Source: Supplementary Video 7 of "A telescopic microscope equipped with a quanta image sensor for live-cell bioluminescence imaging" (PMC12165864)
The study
The authors build a microscope around a very sensitive low-noise camera (the QIScope) to film bioluminescence, light made by a luciferase enzyme and its substrate without excitation light, and test it on living cells.

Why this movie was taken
It is one of the live-cell examples used to look at signal inside and outside cells in the same recording. The cells are immortalised mouse embryonic fibroblasts stably expressing Myrpalm–NLuc, NanoLuc luciferase carrying the Lck myristoylation/palmitoylation sequence that targets it to the plasma membrane; the substrate is Nano-Glo Vivazine. No drug treatment is mentioned. Single panel, one channel; the colour scale runs from dark purple (dim) to pale yellow (bright). Contrast is set high to show faint signal outside the cells, so cell bodies look saturated. Images are denoised by software. The white arrow points to a membrane extension of the central cell. Exposure 20 s; 101 frames, about 20 s apart by the printed clock (min:s), 00:00 to 33:20. Scale bar 50 µm.

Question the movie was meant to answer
What, if anything, does the cell's membrane near the arrow do over time in relation to the faint signal outside the cell?

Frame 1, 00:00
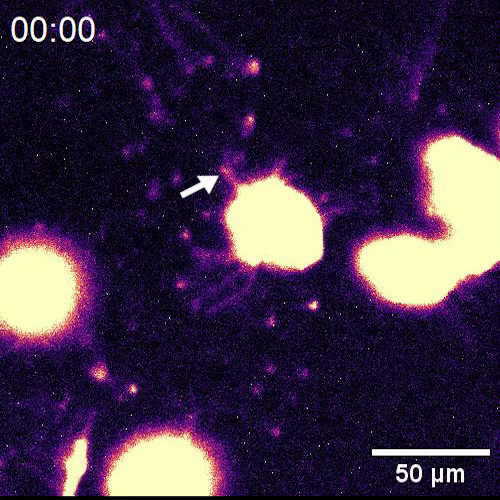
These fibroblasts make NanoLuc with a Lck-derived lipid anchor, whose myristate and palmitate hold it on the inner face of the plasma membrane. NanoLuc oxidises its furimazine-type substrate without ATP, so any membrane carrying active enzyme and reached by substrate can glow, even after detaching from the cell. Vivazine is a slow-release substrate, suited to long recordings. Fibroblasts normally push out actin-driven protrusions and pull them back, and in other work migrating cells leave retraction fibres and migrasomes about 2 µm wide on the substrate (PMC11473597). The movie asks how a living protrusion behaves toward such material.

At the start, the central cell, about 40 µm across, extends several thin processes. The one at the arrow reaches roughly 10 µm from the body to a bright tip, and dim signal already joins that tip to the nearest faint patch, so this patch may be a bent outer part of the same process. Beyond it, across a dark gap, lie separate puncta and dim strands, some in rows, which suggests membrane left on the substrate, though fine processes still joined to cells could look similar. Two neighbours are round with soft halos, probably rounded up and partly out of focus. Cell bodies are saturated, so their enzyme levels cannot be compared, and blur makes the puncta's true size uncertain. One frame cannot show whether the process is advancing or retracting, or whether the joined signal is one membrane or two in contact.

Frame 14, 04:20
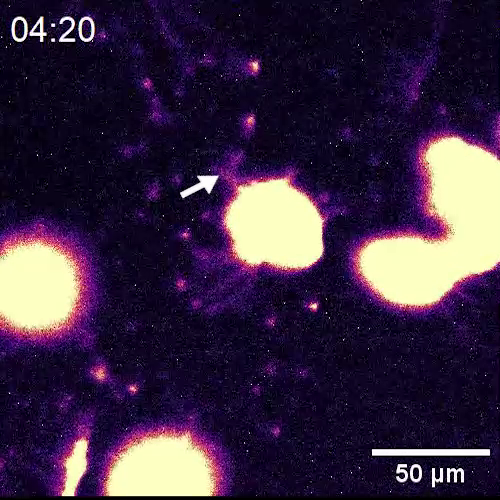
The central fibroblast is remodelling its edge while its body stays in place. At the arrow, the compact bright tip of the process fades by about 40% into a broader band, so membrane has probably spread out of it or flowed back to the body. The band stays continuous with the patch outside, running out from the body and bending toward it, and the patch itself does not dim. The process therefore changes shape without letting go of the nearest outside signal, and it does not advance toward the puncta farther out. The neighbouring spike along the same margin now sits about 5 µm further to the side. Most of this shift comes at about 03:00–04:00, as the edge between the two flattens, probably through local actin assembly and contraction, though one spike may have replaced another.

The brighter puncta hold their positions to within a fraction of a micron, which supports membrane stuck to the substrate rather than vesicles drifting in the medium. They lose only about a tenth of their signal, so falling substrate or enzyme activity explains little of the fading at the arrow. The strands on the opposite side of the cell blur into a softer fan, so some are probably still part of a living protrusion. No punctum is visibly captured or released.

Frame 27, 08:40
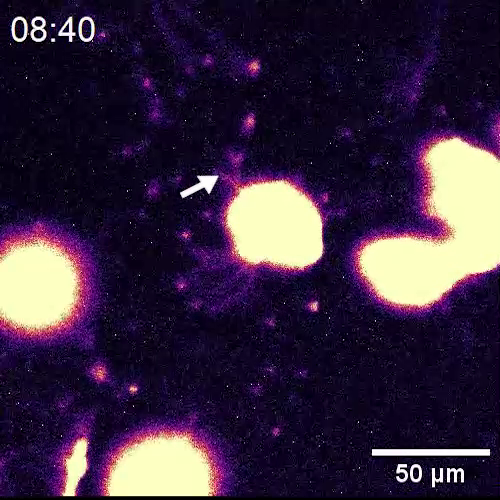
The central fibroblast is drawing in its edge without moving its body. The spike beside the arrowed region shortens gradually over these four minutes, and by 08:40 its few micrometres have merged into a smooth, rounded margin. That pace of roughly 1 µm per minute fits actin disassembly with cortical and membrane tension pulling the protrusion back, although tilting out of focus could contribute.

At the arrow, the process straightens. Its bent inner part swings 1–2 µm sideways until it points more directly at the patch, and the old bright tip at the bend keeps fading. The link to the patch thins to its faintest here, yet it stays several times brighter than the dark gap beyond, so the process narrows to a tether without visibly breaking. The patch, about 10 µm from the body, becomes more compact and its peak slightly brighter while the fixed puncta dim a little, so membrane has probably gathered there. It neither follows the retracting edge nor drifts away, as an adhered end of a tether would behave. Its rough alignment with two fixed puncta farther out would suit membrane left along an old retraction fibre, but their origin was not recorded. The dim fan on the opposite side persists, and no capture or release is visible.

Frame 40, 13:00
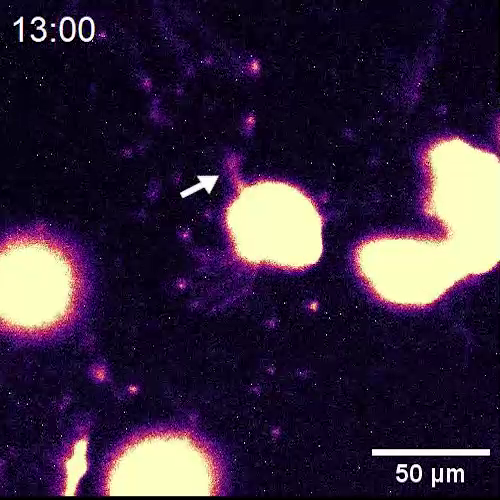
The central fibroblast is thickening its membrane link at the arrow. At 08:40 its short base and the patch beyond were joined only faintly. Between about 10:00 and 12:20 the link's weakest stretch brightens roughly 1.5-fold, and a well-defined process, slightly over 10 µm long, now runs from a brighter, tapered base to the patch. The fixed puncta and the fan on the opposite side are steady or dimmer, so a general rise in substrate would not explain this gain. More labelled membrane has probably entered the process, through renewed actin-driven protrusion or by flow from the body into the existing tether, although the process settling into focus could contribute.

The patch has also lengthened and shifted a micron or two, while the two puncta farther out stay fixed. A shift together with the stalk suggests that the patch is the outer end of a living process rather than detached material. Contact with older extracellular membrane remains possible, but no punctum is taken up or released.

The left-hand round cell moves about 2 µm away from its neighbouring puncta, which do not move, so it is probably only loosely attached.

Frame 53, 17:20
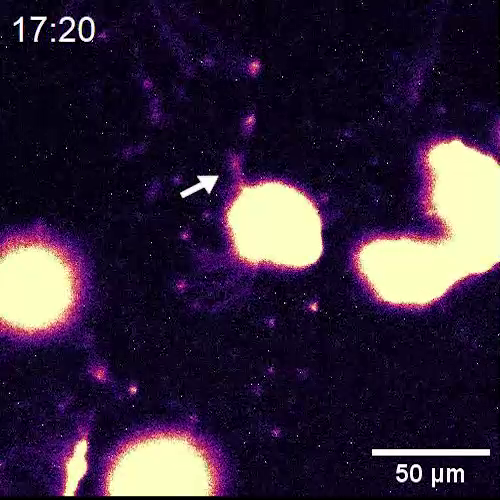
The central fibroblast now maintains the process at the arrow rather than visibly extending it. The link, a little over 10 µm long, persists throughout these four minutes, so its thickening was not a brief flicker. The outer part becomes narrower and is brightest at about 15:00–16:00, then starts to dim. The whole process shifts sideways by 1–2 µm, its base along the cell margin at least as much as its outer part, leaving it straighter and pointing more nearly along the row of two puncta beyond. A tether under tension would probably slide its base and straighten this way as the cell edge rounds up; actin bundling inside a living protrusion could also straighten it, and the frames cannot separate them.

The nearest punctum stays put, with a dark gap of several micrometres between it and the tip, so no contact or uptake is visible. The puncta beside the neighbouring round cells also hold position, which further supports attachment to the substrate. The fan on the opposite side remains weak, and the cell body does not migrate.

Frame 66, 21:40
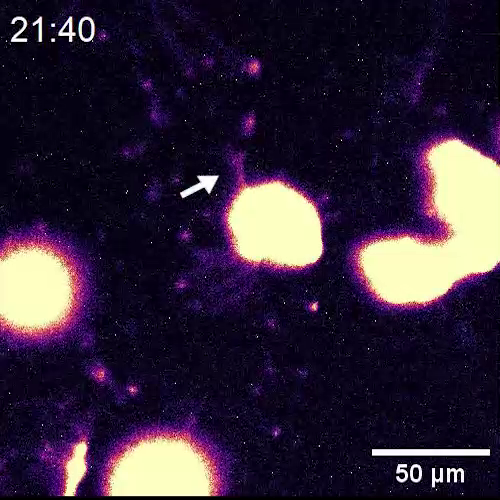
The central fibroblast keeps its process at the arrow but thins it. The link still reaches a little over 10 µm from the body, yet the peak of its outer swelling fades by about a quarter over these four minutes, leaving a narrow, more even stalk with a faint, slightly spread tip. The broad base also draws into the rounded cell margin. Membrane has probably flowed back into the body while adhesion holds the far end, as in a retraction fibre; loss of actin from a living protrusion, or a small focus change, could look similar. The fixed puncta dim by only about 5% here, as part of a gradual decline since the start, so falling substrate or enzyme activity explains little of this fading. The gap to the nearer punctum does not close, and nothing is visibly taken up or shed by this cell.

The slender neighbour near the lower round cell is more active. From about 18:20 it pushes a bulge out of one flank, which reaches roughly 10 µm by 20:00, brightens into a compact tip at 20:40 and is dimmer by 21:40. Faint signal joins it to the flank throughout, so it is probably a side protrusion or a bleb on a stalk. Growth over one or two minutes and fading soon after fit actin-driven extension or membrane pushed out by pressure, and the frames cannot separate them.

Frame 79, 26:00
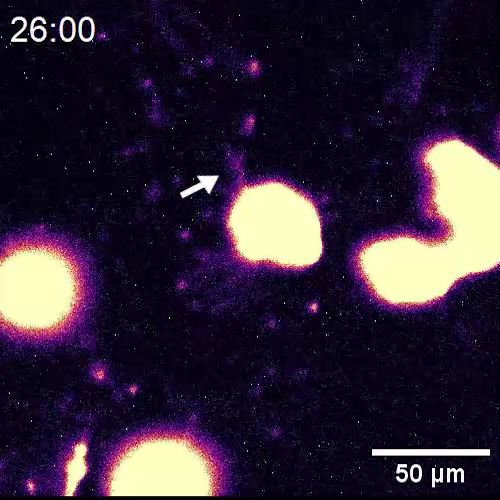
The main event is at the slender neighbour, whose flank appears to release a piece of membrane. The side bulge fades by about 22:40, and a second one forms close to the flank at 23:00–24:20. From 24:40 signal spreads outward farther along the same flank, and at 25:20 it is stretched into a streak. By 25:40 a compact punctum lies about 16 µm from the cell with a dim trail behind it, and by 26:00 most of that trail has gone while the punctum stays bright. This sequence fits a protrusion tip or bleb pinching off, or a vesicle leaving on a thin tether. A tether too faint to detect may remain, and a vesicle that only passed by the flank is a weaker alternative. The cell itself looks narrower and more beaded, partly because the whole field dims and its saturated outline shrinks.

The central fibroblast keeps its process at the arrow with only modest change. The stalk loses some signal by about 23:00 and then holds, remaining joined to a dim, broad outer patch about 10 µm out. Much of this loss matches the slow dimming of the fixed puncta, so further draining of membrane is uncertain. The two puncta beyond stay fixed, and the gap to the nearer one stays open.

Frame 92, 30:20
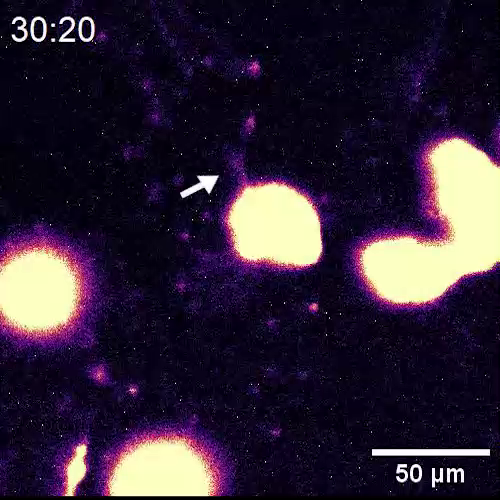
The central fibroblast holds its weak process at the arrow almost unchanged. A dim stalk still joins the body to the patch about 10 µm out, and what it loses here is little more than the fixed puncta lose. The membrane in the process has therefore probably reached a steady state. Adhesion at the far end probably balances the pull of membrane tension and the cortex, which would keep a thin tether stable. The gap to the nearer fixed punctum stays open, with no visible uptake or shedding by this cell.

The fixed puncta have declined gradually since the start and are now at about 60% of their first brightness. Falling substrate, enzyme inactivation or slight defocus therefore lowers signal across the field, and brightness alone is a poorer measure of membrane here.

The punctum that separated from the slender neighbour's flank moves a few micrometres farther along after 26:00. It reaches the edge of the recorded field at about 26:40, dims there, and is gone by 27:20. Its movement contrasts with the anchored puncta, which suits freed or loosely tethered membrane, though its fate lies outside the view. The flank it left stays quiet afterward.

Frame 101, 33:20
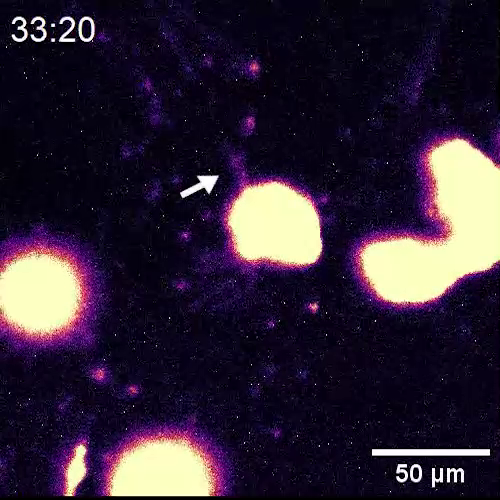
The central fibroblast ends the recording still holding its thin process at the arrow. The faint stalk and outer patch, about 10 µm from the body, persist with little change over these three minutes, so adhesion at the far end probably still balances membrane and cortical tension. The nearer punctum stays fixed across an open gap, with no visible uptake or shedding by this cell.

The left-hand round cell shifts by about 1–2 µm while the puncta beside it stay put. Field drift is therefore unlikely. The cell has wandered by a few micrometres during the recording, so it is probably loosely attached and rocks in place.

Across the movie, the membrane at the arrow redistributes within a process that stays joined to the nearest outer patch: its first bright tip fades, the link thins, thickens and then thins again without visibly detaching. This supports a dynamic living process beside more stable extracellular membrane, but shows neither capturing the other nor how the fixed puncta formed. The one apparent release of membrane came from the slender neighbour.

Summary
The lipid-anchored NanoLuc marks membrane that carries active enzyme and is reached by substrate, whether it belongs to a cell or lies outside one. The central fibroblast stayed in place while remodelling its edge. At 00:00 it had a process at the arrow, already joined by dim signal to the nearest faint patch, and a neighbouring spike. By 04:20 the arrowed tip had faded, and by 08:40 the spike had merged into a smooth margin, probably through actin disassembly and membrane tension, while the process straightened and its link thinned. Between about 10:00 and 12:20 the link brightened roughly 1.5-fold, and it was strongest at about 12:00–16:00. It thinned again by about 23:00, but a faint stalk and patch remained at 33:20. Adhesion at the far end probably held them. Nearby, the slender neighbour pushed out flank bulges (about 18:20 to 24:20), and a punctum separated from its flank at about 25:20–26:00 and left the field. The other puncta kept their positions, as substrate-bound membrane would. They faded gradually to about 60% from the start onward, so substrate loss, enzyme inactivation or defocus lowered the signal throughout, and not all dimming means membrane loss.

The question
The movie answers this partly. The membrane near the arrow stays joined to the nearest faint patch throughout, while the amount of membrane in the link changes. It thins and straightens (00:00 to 08:40), fills (about 10:00 to 12:20), holds (to about 17:20), then thins without visibly detaching. The gain came while fixed puncta dimmed, so it is not a rise in substrate; flow of membrane into the existing tether, new protrusion along it or a focus change could explain it. The patch is probably the process's own outer end, although contact with older extracellular membrane is not excluded. The fixed punctum beyond is never contacted across its open gap, and the central cell shows no uptake or release. The movie supports a changing connection with the nearest signal, but does not establish its purpose.

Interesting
The process at the arrow lines up roughly with two fixed puncta, spaced about 15–25 µm apart. They could be remnants of a retraction fibre or migrasomes on an old migration path. In other work, cells that round up in place also leave retraction fibres behind (PMC10165398), so migration is not required. Confidence is low to moderate; filming cells as they migrate or round up, with a TSPAN4 marker, would test it.

The slender neighbour's flank appears to shed a compact piece of membrane within about a minute, after earlier bulges there. It could be a pinched-off protrusion tip, a bleb or a vesicle on a tether too faint to see. Confidence is moderate that it came from the flank and low on mechanism; faster imaging with an actin marker would help separate these.

Extracellular puncta keep producing light for 33 minutes, although the anchor should place NanoLuc on the inner face. They could be sealed vesicles that substrate enters, or opened fragments. I am confident that their activity persists, but not of their topology; a membrane-impermeant NanoLuc inhibitor would quench only exposed enzyme.

The central cell loses its spike, and the strands on its opposite side lose definition and dim somewhat more than the fixed puncta, which could reflect broader retraction from stress, substrate exposure or preparation for division. Confidence is low, because focus change could mimic strand loss. Phase-contrast imaging with and without Vivazine, plus actin and mitotic markers, would separate these.

